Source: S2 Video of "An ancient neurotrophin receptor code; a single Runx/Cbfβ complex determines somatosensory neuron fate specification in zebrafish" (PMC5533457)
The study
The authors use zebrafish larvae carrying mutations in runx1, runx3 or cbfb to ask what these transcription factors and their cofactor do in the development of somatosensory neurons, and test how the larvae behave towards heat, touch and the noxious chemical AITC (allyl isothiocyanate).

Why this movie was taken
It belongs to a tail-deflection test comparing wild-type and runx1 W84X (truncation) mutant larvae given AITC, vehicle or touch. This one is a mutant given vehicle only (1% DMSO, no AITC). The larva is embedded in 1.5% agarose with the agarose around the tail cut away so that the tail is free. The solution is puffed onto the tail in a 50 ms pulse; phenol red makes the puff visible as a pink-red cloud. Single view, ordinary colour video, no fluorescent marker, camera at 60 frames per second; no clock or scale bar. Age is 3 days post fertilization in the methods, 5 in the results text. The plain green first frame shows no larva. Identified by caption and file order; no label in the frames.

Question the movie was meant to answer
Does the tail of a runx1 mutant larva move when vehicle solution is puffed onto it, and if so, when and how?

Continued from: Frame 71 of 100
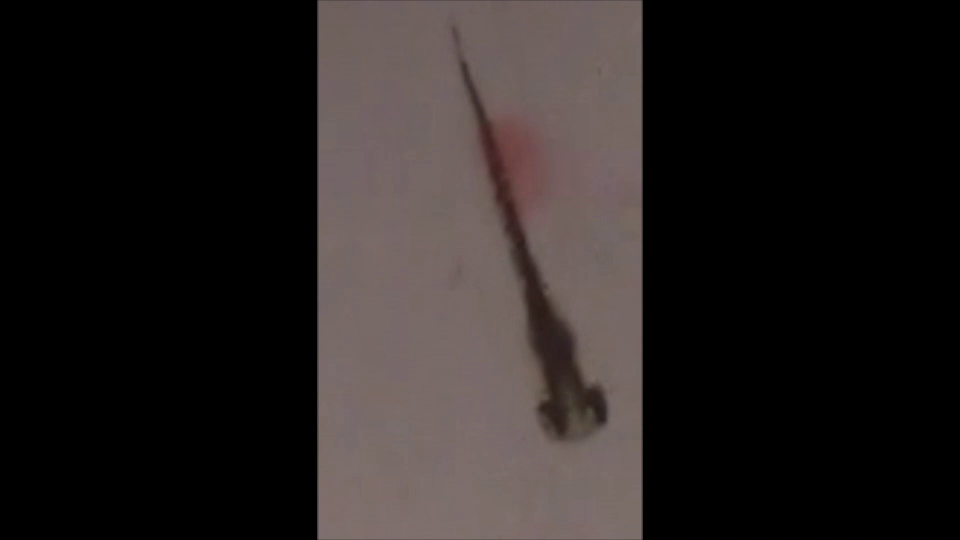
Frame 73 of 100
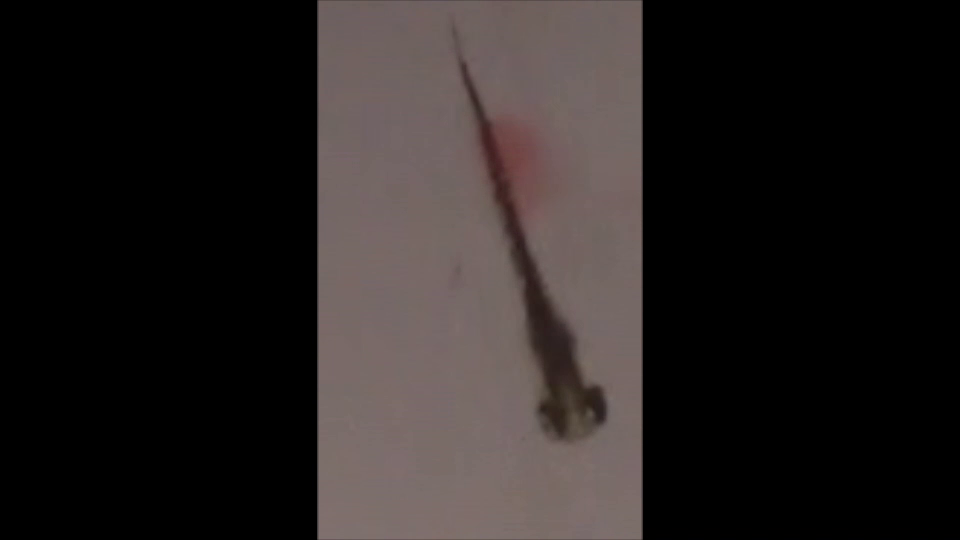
The mutant's motor circuit stays quiet for another two frames, about 33 ms at camera rate. The tail keeps the line it settled into, and trunk and head stay put, so neither an escape bend nor a delayed swim stroke has begun. The fin-like tip looks fainter and the cloud's edge softer only as the whole image refreshes, so neither shows movement or a second jet.

The jet arrived roughly 270 to 300 ms ago, and phenol red still marks vehicle against the mid-tail flank. This short stretch adds little beyond showing that the recoiled tail remains at rest, as expected if 1% DMSO gives chemically sensitive endings little drive. It does not change the open question of whether the push was simply too weak or this mutant's touch neurons are less sensitive.

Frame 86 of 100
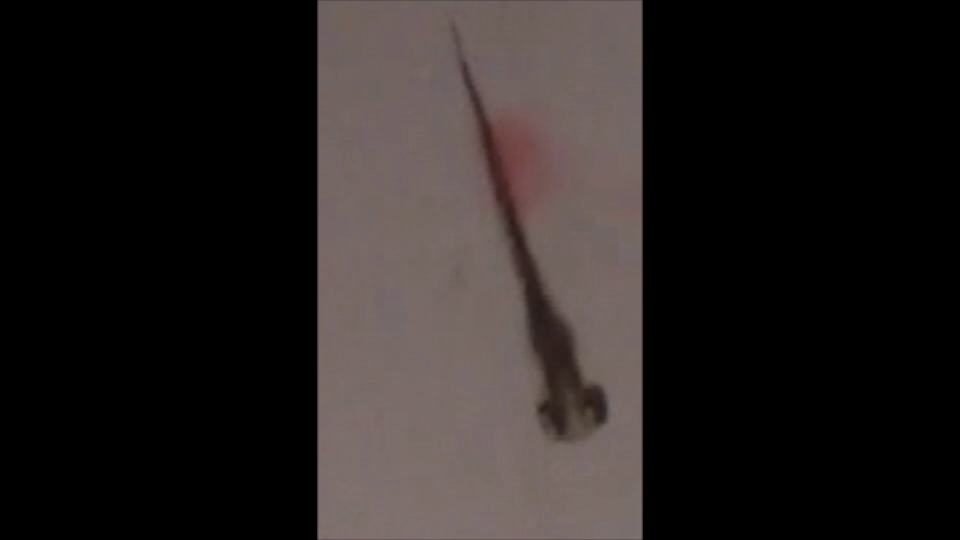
The mutant's motor circuit stays quiet for another 13 frames, about 220 ms at camera rate. Tail, trunk and head hold their positions throughout. The trunk's smoother edge reflects image refresh, because its midline does not move.

The phenol red cloud gives indirect support: it stays compact against the mid-tail flank, whereas a tail beat would probably have stirred and dispersed it. A twitch small enough to fall between the moments examined would therefore also have had to leave the fluid undisturbed.

The jet arrived roughly 480 to 520 ms ago, so the quiet now also covers part of the time in which a slower, chemically driven response could appear. Its absence fits 1% DMSO giving TRPA1-expressing endings little drive. It does not show that those endings work, since a mutant lacking functional ones would stay equally still; that needs the AITC and wild-type comparisons.

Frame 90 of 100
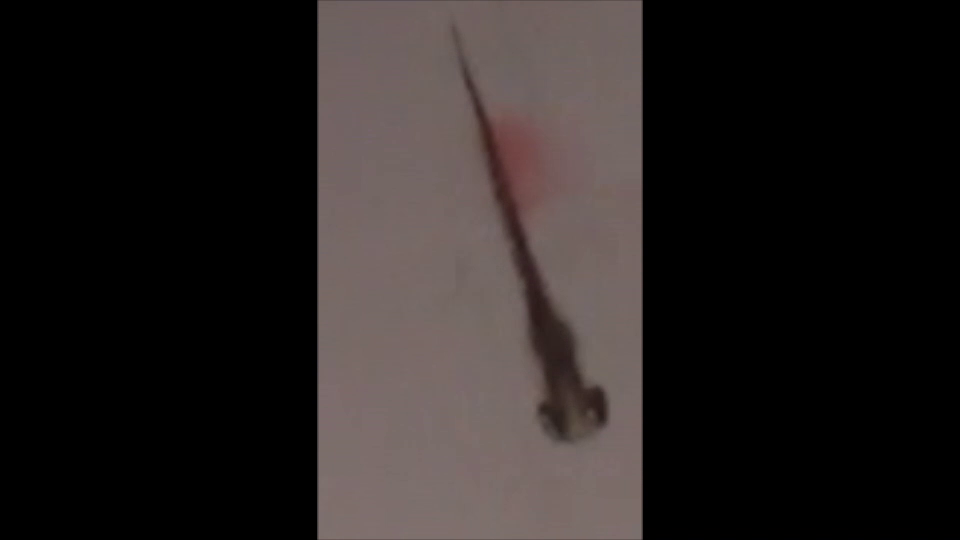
The mutant's motor circuit stays quiet for another four frames, about 70 ms at camera rate. The free tail keeps the same line to its tip in every frame, with no bend, and the slight changes around the eyes and trunk edge are no larger than flicker. Agarose holds the head and trunk, so their stillness, which I have cited repeatedly, says little about muscle activity; the free tail is the informative readout.

The jet arrived roughly 550 to 580 ms ago, and phenol red still marks vehicle against the mid-tail flank, undisturbed by any stroke. The touch neurons' response to the brief push has probably ended without recruiting the escape circuit, and the lingering 1% DMSO is not visibly driving one through chemically sensitive endings. A later chemical response remains possible, and the stillness alone cannot reveal a sensory defect.

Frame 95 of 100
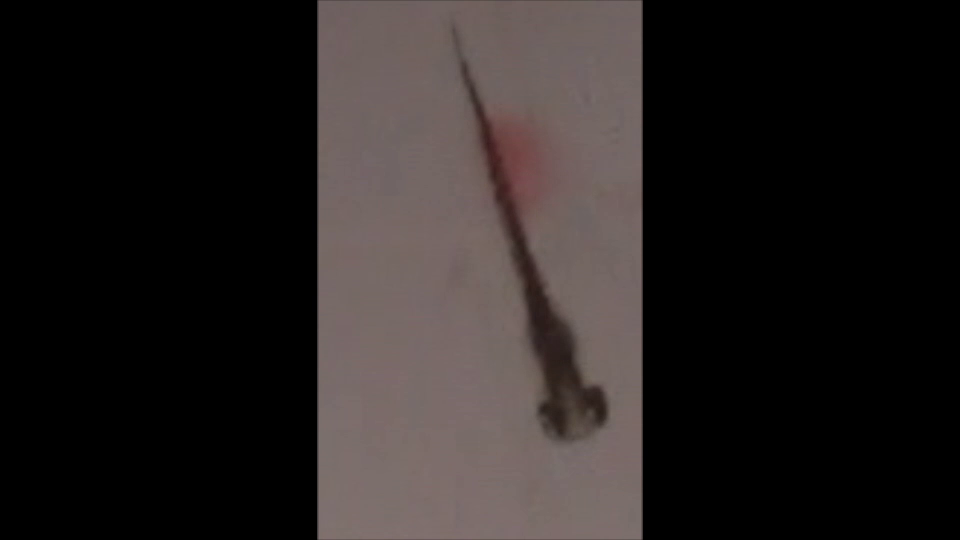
The mutant's motor circuit stays quiet for another five frames, about 80 ms at camera rate. The free tail keeps its line to the tip in every frame, and the crisper far tail comes with an image refresh rather than a bend.

The jet arrived roughly 630 to 670 ms ago, and phenol red still marks vehicle along the mid-tail flank, with no change in the cloud beyond flicker. The mechanical push was brief, whereas the vehicle has lain beside the tail since before the jet and has stayed long after the nominal 50 ms pulse. With AITC in the puff, TRPA1-expressing endings would probably have had this whole period to be activated; in the study's wild-type AITC movie the large bend comes only about 150 ms after the jet. With 1% DMSO they apparently receive too little drive to recruit the escape circuit. The quiet is what a vehicle control should show if the solvent is not irritating, but it cannot distinguish that from reduced sensitivity in the mutant, and a later response is not excluded.

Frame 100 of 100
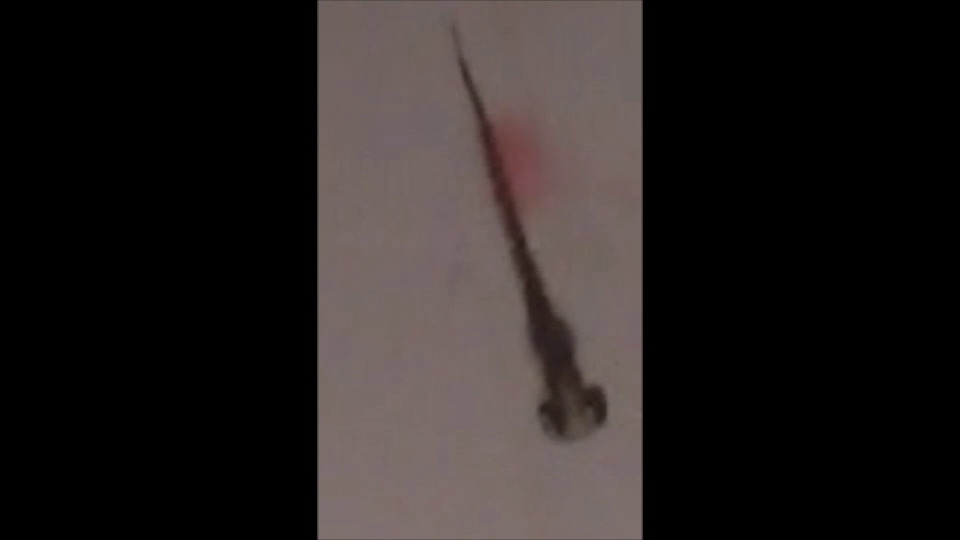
The mutant's motor circuit ends the movie quiet: over the last five frames, about 80 ms at camera rate, the free tail keeps its line to the tip, with no escape bend or swim stroke. The jagged trunk edge at frame 99 is a video artefact, not muscle activity.

The larva's only visible movement was the small tail shift when the jet struck, about 720 to 750 ms ago, at most about 3% of body length at the tip and gone within roughly 100 ms, most likely passive. The push probably left touch neurons below the threshold for recruiting the escape circuit. Vehicle has been visible beside the tail for up to about 1.6 s, although a single view cannot prove skin contact before the jet moved the tail.

So 1% DMSO evoked no visible active response here. One still mutant cannot separate a harmless vehicle from reduced sensitivity; the touch, AITC and wild-type trials must do that.

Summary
In zebrafish larvae, sensory endings in tail skin detect force or chemicals and excite spinal and hindbrain circuits that drive one-sided muscle contraction, bending the tail. AITC would normally engage this circuit through TRPA1; this runx1 mutant received only 1% DMSO. Times count from movie start and assume 60 frames per second.

From frame 2 to 55 (0.03 to 0.9 s), the free tail stayed straight, without visible spontaneous movement, although phenol red already lay beside it, probably leaked vehicle. At frame 56 (0.93 s), the cloud strengthened and extended toward the tip, and within that one frame the tail beyond the cloud shifted away from it. The tip peaked at frame 57, about 3% of body length off its line. The tail was more than half way back by frame 58, on its original line by about frames 60 to 62 (1.0 to 1.03 s), and quiet to the end (1.67 s). The shift was probably passive. The push and lingering vehicle apparently failed to recruit the escape circuit, but its sensory neurons were not observed.

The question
The tail moved slightly, but no escape or swimming followed. The shift began with the jet at frame 56, peaked at frames 56 to 57 and was over by about frame 62, without a second stroke. Frames 14 and 44 show the baseline; frames 73 and 100 show the later quiet.

The movie clearly answers whether a large bend occurred within about 0.7 s of the jet: it did not. It only partly answers how the tail moved, because a weak contraction could resemble a push, and an earlier puff before frame 5 cannot be entirely excluded. Alone it cannot show whether runx1 loss altered sensitivity, or exclude a later response. In the companion movies, a wild-type larva given vehicle also shows no visible bend, which favours a harmless vehicle, and a runx1 mutant bends its tail strongly when touched, so such mutants can detect contact and drive the muscle.

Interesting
1. The tail was displaced within one frame but took four to five to return, slowing toward rest without overshoot. This could reflect passive tissue elasticity damped by water, or fading jet flow. Both AITC companion movies show a similar push and recoil over several frames; in the wild type a separate U-shaped bend starts about 150 ms after the jet, and in the mutant none follows. Fairly sure. Repeat the puff on a paralysed larva with faster imaging; an unchanged movement would be passive.

2. Phenol red lay beside the tail for about 0.9 s before the jet. Both AITC companion movies also begin with dye at the pipette tip. TRPA1-expressing endings might therefore meet AITC early and respond or desensitise before the puff, blurring latency. The wild-type larva stayed still for about 0.4 s with dye over its tail before its jet, so any early drive was weak; desensitisation remains open. Confident about the early dye, less so about skin contact. Image from the side, and compare leaking and sealed pipettes.

3. A push strong enough to displace the tail evoked no visible escape. It may lie below the circuit's threshold, or the mutant's touch neurons may respond weakly. The strong bend of another mutant to direct touch favours a subthreshold push, but a milder loss of sensitivity is not excluded. Uncertain, from single larvae. Apply graded jets to mutants and wild-type siblings while imaging calcium in Rohon-Beard and dorsal root ganglion neurons.

